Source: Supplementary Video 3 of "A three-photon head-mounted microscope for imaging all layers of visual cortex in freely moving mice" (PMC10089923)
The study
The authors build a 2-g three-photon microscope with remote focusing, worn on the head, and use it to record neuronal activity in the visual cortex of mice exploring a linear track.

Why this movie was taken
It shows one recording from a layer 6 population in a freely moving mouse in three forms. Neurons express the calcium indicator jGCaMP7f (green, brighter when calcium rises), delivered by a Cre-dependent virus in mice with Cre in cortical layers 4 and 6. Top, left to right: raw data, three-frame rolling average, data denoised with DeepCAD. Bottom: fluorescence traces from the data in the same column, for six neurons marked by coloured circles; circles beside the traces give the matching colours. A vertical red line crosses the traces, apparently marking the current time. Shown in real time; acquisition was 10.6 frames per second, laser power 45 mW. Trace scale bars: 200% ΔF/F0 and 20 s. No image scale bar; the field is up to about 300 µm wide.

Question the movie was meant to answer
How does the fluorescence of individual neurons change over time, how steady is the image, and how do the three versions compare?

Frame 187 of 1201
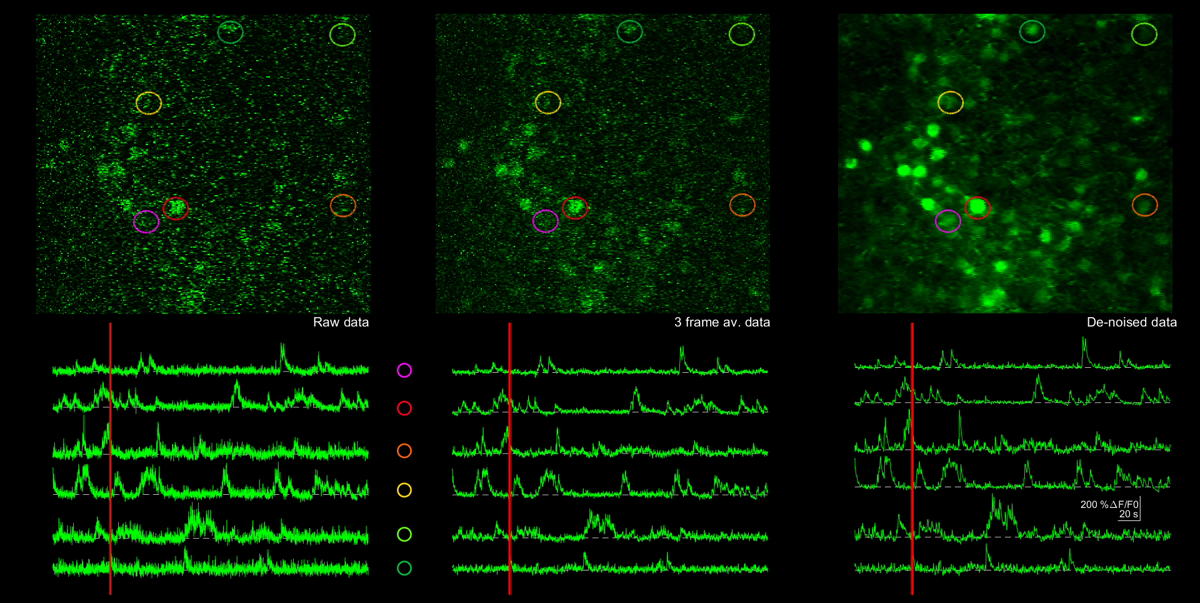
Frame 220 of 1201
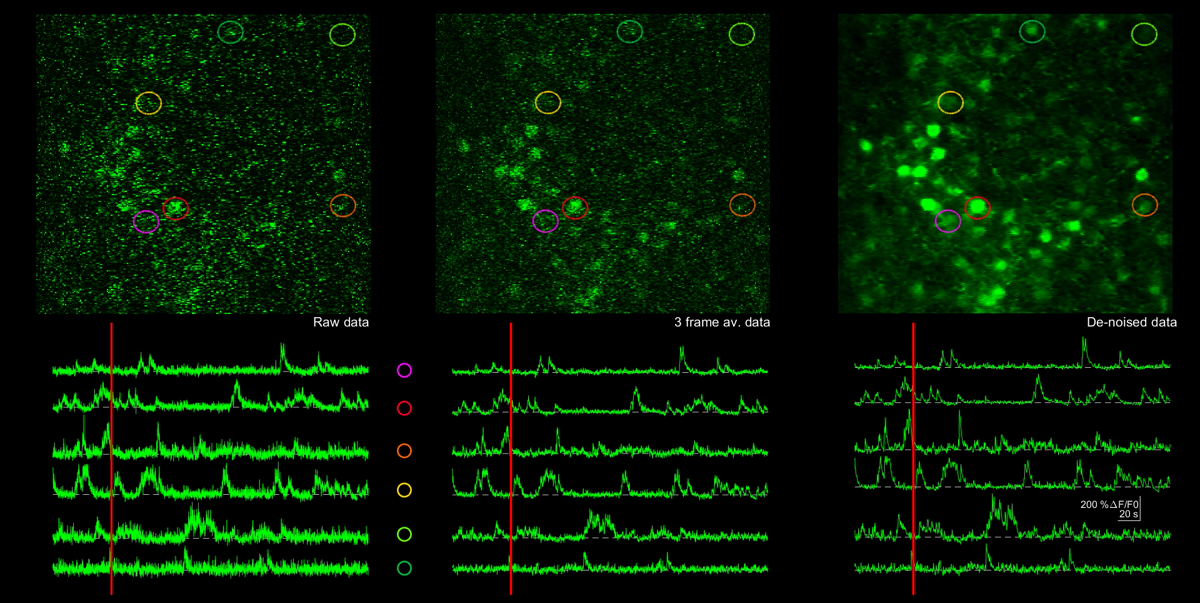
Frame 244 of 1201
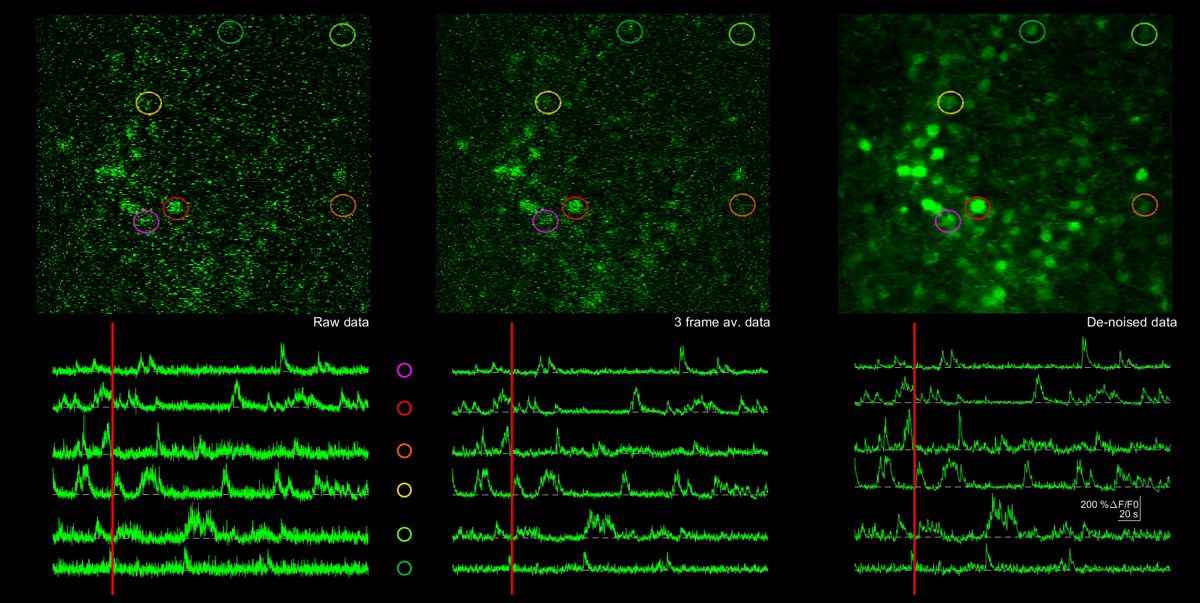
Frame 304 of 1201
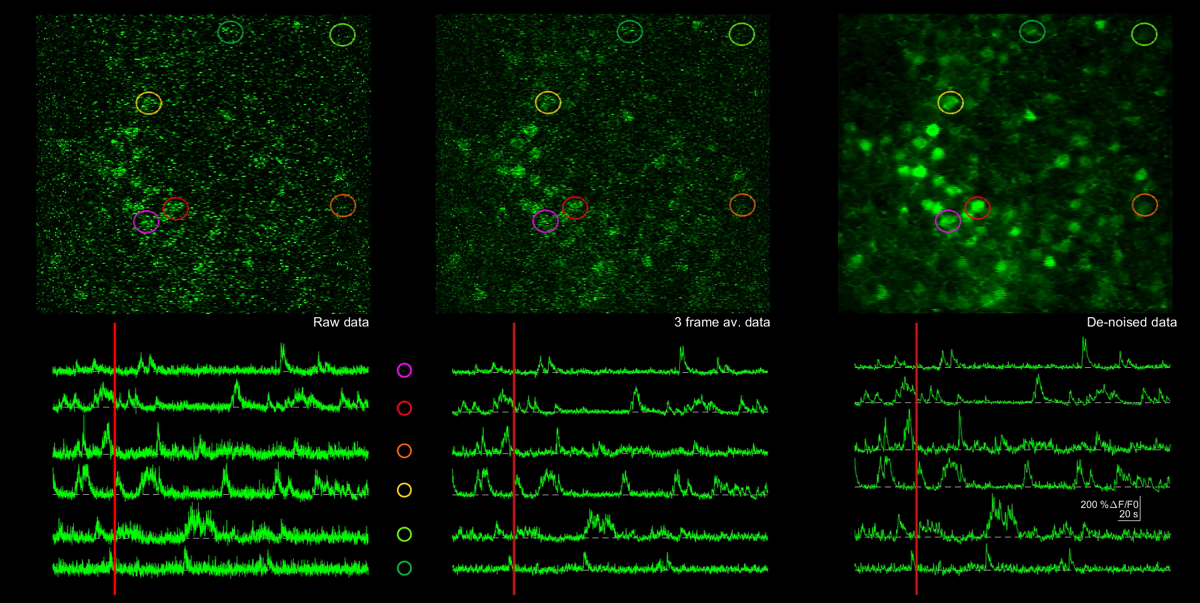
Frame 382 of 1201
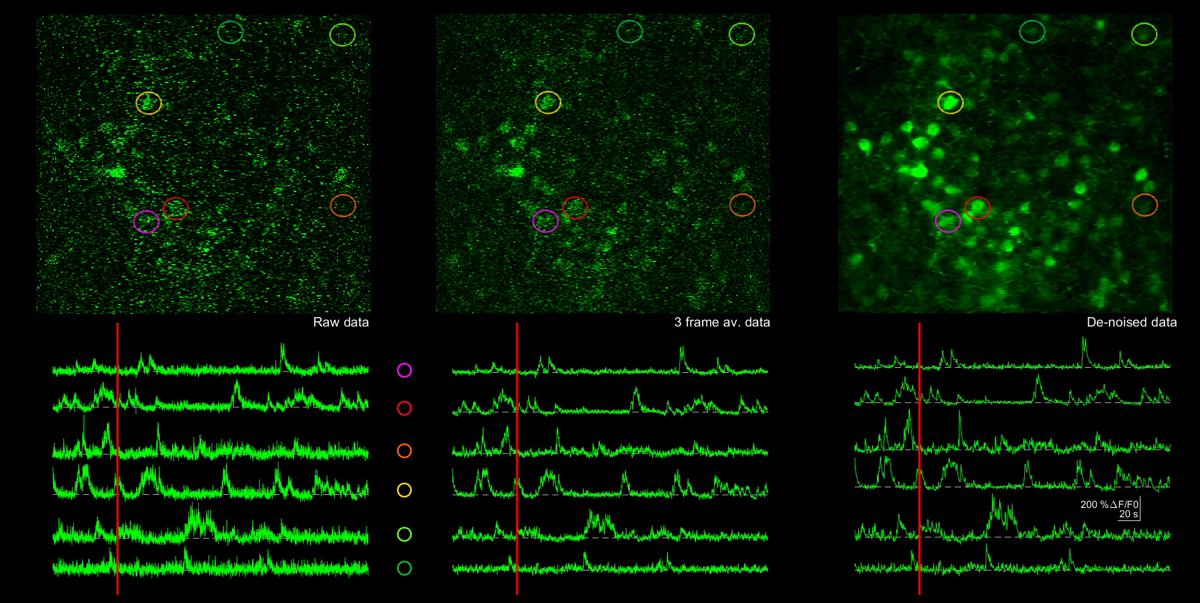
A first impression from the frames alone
An ordered population sequence seems to play twice, about 21 s apart. Seen: near frame 200 the cell beside the third-trace neuron dims while scattered somata gain signal. About 100 frames later (near 300) the fourth-trace neuron starts a stepwise transient, as the second-trace neuron declines. Near 829 a similar exchange occurs. About 110-125 frames later (940-952) the fourth-trace neuron again starts a stepwise transient, as the second-trace neuron again declines. Both lags are roughly 3.5-4 s. The notes compare the two exchanges but not what follows them. Inference: the mouse may repeat a behavioural cycle, such as a run or turn on the linear track, that moves the brain and then drives position- or view-linked firing. Not everything repeats: the third-trace transient occurs only in the first pass and the first-trace transient only in the second. Two repeats can easily arise by chance.

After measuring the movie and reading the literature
Cell groups change similarly twice; sequence not established
In a 40-second clip of deep visual-cortex cells, 49 of the 60 regions that changed clearly at both of two moments 22 seconds apart changed in the same direction, but a repeated firing order is not shown and similarities this large can arise by chance from slow shared activity.

Does this layer 6 population play an ordered sequence twice? What is seen is narrower. Of 136 automatically found regions, 60 changed clearly at both frame 277 and frame 952, and 49 of those 60 changed in the same direction; 11 did not. Raw pixels give 53 of 62. The earlier exchange repeats more weakly: 10 of 28 cells active at frame 205 are active again at 826, against 6.4 expected.

Three needed tests cannot be run: behaviour was not filmed for this clip, no depth reference is shown, and the population is available for only 40 s. One that can be run came out against a special repeat. If cells keep their shared slow fluctuations but lose any true repetition, equally strong switches and sequences are common (p=0.995 and 0.90). With the two switch times fixed, p is 0.077 for similarity and 0.04 for the 49 of 60 count, for times picked after looking.

Order was tested directly. Inside the period before the switch, peak order is unrelated between passes (rho -0.02, 21 cells), and likewise after it (-0.01, 31 cells). An implanted repeat of 30% variance is detected (0.54, 0.64). Against this reading, order across the whole span does repeat (0.58, 58 cells), more than when order is scrambled inside states (0.24-0.49) or under shared-fluctuation surrogates (p=0.01), and one raw window of 15 cells is positive (0.37, p=0.005). A coarse order is not excluded.

The proposed trigger is weak. The fourth-trace neuron rises on time after 2 of 5 exchange-like moments, while 22% of arbitrary frames meet the same rule; the exchange the first reader named in pass two (826-829) gives only a weak rise. Onset lag in pass two is 60-174 frames depending on threshold. Second-trace decline is clear at four of eleven fourth-trace crossings.

Cause is untested. In Video 5, a different recording, activity in the light is unrelated to track distance, but in the dark it is more similar at nearby positions (rho -0.31, beyond the 5% surrogate level), which favours a behavioural link; the heading relation goes the wrong way. Depth movement is also open: non-soma pixels repeat (0.16-0.30), less than somata (0.40-0.49), and Supp Fig 7 measures lateral stability only.

The figures opened show no repeated sequence; Fig 5 shows layer 6 cells swapping with light. Visual-cortex neurons encoding actions and movement in freely moving rats are known (PMC10319800). What remains is one pair of similar population changes, ordinary by the strictest test.

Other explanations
(a) Axial brain motion (~15% for the main effect, more for the brief exchange). For: the cell dips and recovers within ~1-1.5 s; non-soma pixels repeat too (switch r 0.30, raw 0.25; exchange 0.22, raw 0.16). Against: soma pixels repeat more (0.48, 0.49; 0.48, 0.40); residual lateral shift is unchanged, but that is after motion correction, so it says little about depth. Untestable here.
(b) Behaviour-locked ordered sequence (~8%). For: span rho 0.58 with the p values above; in Video 5 dark, activity is more alike at nearby positions. Against: no consistent order inside states; 2 of 5 follow-ups; unequal lags; irregular fourth-trace onsets over 282 s; no relation in Video 5 light. Behaviour untested for this clip.
(c) Lights switching (~5%). For: Fig 5a,b shows L6 cells swapping between light and dark. Against: those epochs look much longer. Lighting in this clip is not stated in the passages read.
(d) DeepCAD or display (~5%). Against: same results in raw pixels. Clipping does affect the second-trace cell.

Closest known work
Nearest opened: PMC10319800 (passages): in freely moving rats about half of visual-cortex neurons stably encode actions (51% in darkness) and many encode head and body movement. Same: repeated behaviour should re-engage the same cells. Differs: rats, electrodes, measured behaviour.
PMC7544510 (passages): mouse V1 follows position and distance in a virtual corridor; theta influence is stronger in putative layer 6. Differs: head-fixed, many traversals.
PMC8376248 (abstract only): recurring layer 2/3 ensembles in awake mouse. PMC12889743 (abstract only): gaze organises V1 in freely moving marmosets.
PMC10089923 (source; searched, figures opened): L6 turnover with light.
Left as new: only one example of two similar population changes in layer 6 of a freely moving mouse, cause unknown and not beyond shared-fluctuation chance.

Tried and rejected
- Fixed ~21 s lag: the mean off-diagonal peaks at 23.1 s, 27.9 s after detrending.
- Independent-shift significance as proof: it erases shared fluctuations; replaced by covariance-preserving surrogates. These are periodic, blur sharp switches and are strict; they still detect an implanted repeat.
- 562/604 as strong counter-examples: downgraded, since few cells match.
- Using Video 4's camera for this clip: mean images differ by eye, 27 vs 45 mW (a check and the movie legend).
- Video 5 LED tracking is incomplete (80-92% of kept frames) with few passes.
- ROIs are automatic peaks, not verified neurons. Checks failed and were rerun.

